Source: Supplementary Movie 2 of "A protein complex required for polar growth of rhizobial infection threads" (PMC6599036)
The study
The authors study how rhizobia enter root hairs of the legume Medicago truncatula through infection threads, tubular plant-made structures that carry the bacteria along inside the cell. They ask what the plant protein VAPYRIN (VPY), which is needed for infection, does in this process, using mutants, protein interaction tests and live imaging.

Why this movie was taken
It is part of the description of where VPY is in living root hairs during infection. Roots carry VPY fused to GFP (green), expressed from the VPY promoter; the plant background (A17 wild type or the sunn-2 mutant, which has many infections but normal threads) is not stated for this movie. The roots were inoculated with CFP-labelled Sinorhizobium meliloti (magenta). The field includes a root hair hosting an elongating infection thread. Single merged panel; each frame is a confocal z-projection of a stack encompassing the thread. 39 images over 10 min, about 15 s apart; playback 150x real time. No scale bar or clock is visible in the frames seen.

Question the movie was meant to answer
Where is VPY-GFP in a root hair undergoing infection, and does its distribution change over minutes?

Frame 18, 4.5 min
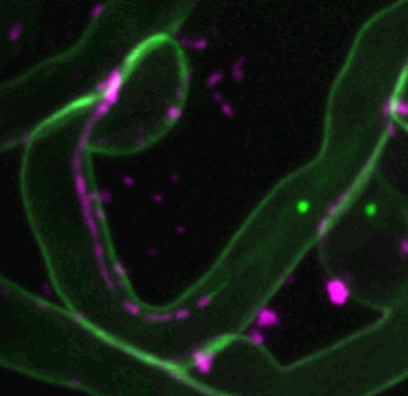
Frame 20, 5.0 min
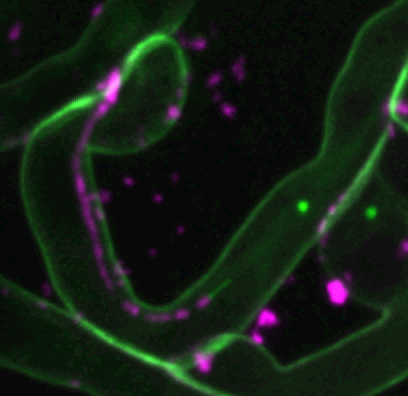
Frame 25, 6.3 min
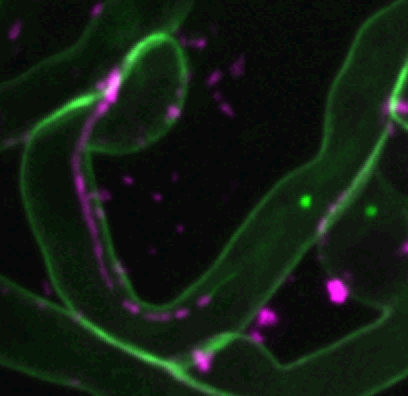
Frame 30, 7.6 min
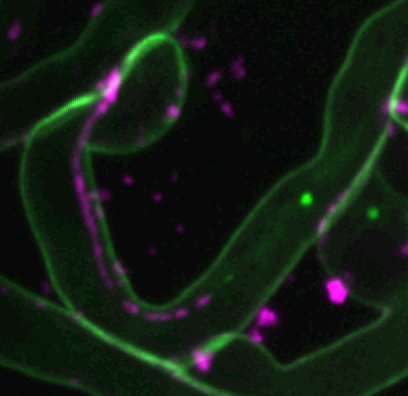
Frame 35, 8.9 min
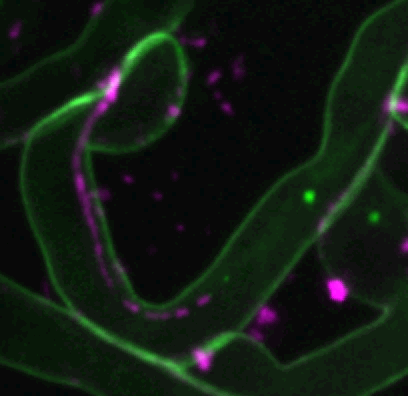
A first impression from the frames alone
The VPY streak breaks from the bacterial side and collects into a distal bead. Seen: after the streak reaches its greatest length, a bead brightens near its outer end while the line back to the leading bacterium thins and is lost by about 8 min. Most outside bacteria change little during the bead's brightening. Inference: a polarised rearrangement, with VPY leaving the bacterial side and gathering away from it, resembles pearling of a thin membrane tubule, condensation of a scaffold protein, or detachment of a tip compartment. The bead gains less than the line loses, so some VPY must also disperse, bleach or leave the imaged depth.

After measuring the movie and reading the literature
Infection-tip protein line shrinks to a bead
In one Medicago root hair, a thin line of the infection protein VAPYRIN ahead of the invading bacteria faded, mostly in its middle, and left a compact bead farther out, but this was seen once and the movie cannot show what kind of structure came apart.

This report rests on one event, and its deciding test cannot be run: only unprojected stacks would exclude a line tilting out of depth, and there is no membrane marker.

Infection threads grow at their tip, where VAPYRIN (VPY) gathers. Here a bright VPY cap ahead of the leading bacterium fades and returns as a thin line into the cytoplasm. What happens as that line disappears, between about 6 and 8 min?

A change of shape is seen. Over frames 24-30 the proximal line falls from 2837 to 596, while the outer part shortens from 14-15 to 9 px and its peak rises from about 30 to 48. Three points differ from the first reading. The outer sum hardly changes (2590 to 2790) while the proximal part loses 1333, so the bead looks like compaction, not collection. A small focus stays at the old base in 13 of 13 frames 23-35, so fading is strongest in the middle. And the bead steps back at frame 33 before drifting out.

Some measurements go against a clean break. The gap reaches background in only 5 of 8 frames. The outer peak was already high at frames 19-22, so the bead's brightening partly restores an earlier level. Streak brightness follows focus drift over the movie (rho 0.88 against outside bacteria), and the fade at frames 13-17 with its return coincides with that drift.

I therefore added a focus test using bacteria inside the same thread. Their signal stays at 0.92-1.03 over frames 24-32; it predicts 2248-2790 for the line in frames 28-32, and 597-1360 is observed, lower in 5 of 5 frames. Bleaching does not fit either: the adjacent wall changes from 70 to 68. Break-up in place is my best account at about 60%, depth about 20%. Whether it is a pearling membrane tubule, a coarsening protein assembly or retraction is untested. VPY bodies are endosomal in tobacco leaves, which makes a membrane plausible and no more.

The source paper already uses this movie to describe a highly dynamic cap sometimes extending into the cytoplasm. A punctum ahead of the bacteria is the usual picture for VPY (Fig. 3e) and LIN (Fig. 4), and puncta move and fuse (Fig. 5). The RPG paper shows a patch ahead of bacteria. What remains is the passage from line to bead, which I did not find in what I read or viewed. The other movie has no infection thread, so repetition is not testable.

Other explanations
1. Depth artefact: part of a tilted line leaves the stack (about 0.2). For: streak follows focus; fade at frames 13-17 and return at 18-19 coincide with z drift. Against: bacteria of the same thread stay at 0.92-1.03 while the line falls, and the outer part shortens. Not excluded: the line could tilt independently of the bacteria.
2. A separate mobile VPY dot lies at the end of a fading line (about 0.12). For: bead moves back and forth; VPY dots move and fuse (Fig. 5d,e) and a VPYL dot moves within 5 min (Fig. 8j). Against: the bead emerges from the line's outer segment and no incoming dot is seen.
3. Bleaching or dispersal of the line without break-up, unmasking a bead already there (about 0.08). For: distal peak already high at frames 19-22. Against: adjacent wall 70 -> 68 in frames 24-32, and the distal part shortens.
4. The bead marks the true thread tip ahead of bacteria: an overlapping account of its final position (about 0.15), not exclusive. For: puncta ahead of bacteria are usual for VPY (Fig. 3e) and LIN (Fig. 4t-y). Against: backward step at frame 33; thread advance only about 10 micrometres in 2 h in supplementary Fig. 4, though the missing scale prevents a speed comparison.
Tubule pearling or fission, condensate coarsening and cytoskeletal retraction are all untested.

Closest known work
Nearest: PMC6599036 (source, opened). Same: protein, movie, dynamic cap, extension into the cytoplasm, punctum ahead of bacteria. Left as new: the passage from line to bead, with fading strongest in the middle and a brief base remnant, in one event.
PMC9991063 (RPG, 2023; opened by passages): VPY and RPG share tip puncta, with an RPG patch ahead of bacteria; passages read describe no line becoming a bead.
PMC6558636 (Vapyrin-bodies, 2019; opened by passages): mobile endosomal/trans-Golgi bodies, characterised mainly in tobacco leaves; no infection threads, no line break-up in passages read.
PMC12961261 (opened by passages; abstract): bacterial movement in threads, 2-6 micrometres per hour; not VPY.
PMC9445082 and PMC9931111 (not opened; abstracts only): VPY ankyrin domain in mycorrhiza; RPG with CERBERUS in Lotus.

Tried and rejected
Straight-axis sums replaced by curved-path ROIs, because the line bends. Line feeding the bead: distal sum does not rise as needed. Whole-field defocus as sole cause: tested with outside bacteria and then with three bacteria of the same thread; explains much of the movie-wide variation, not frames 28-32. Clean break at the bacterial side: base remnant in 13 of 13 frames 23-35. Cleanly empty gap: withdrawn, holds in 5 of 8 frames. Bead as newly brightened material: weakened, since similar distal peaks existed at frames 19-22. Comparing extension speed with thread growth: left open for lack of scale.

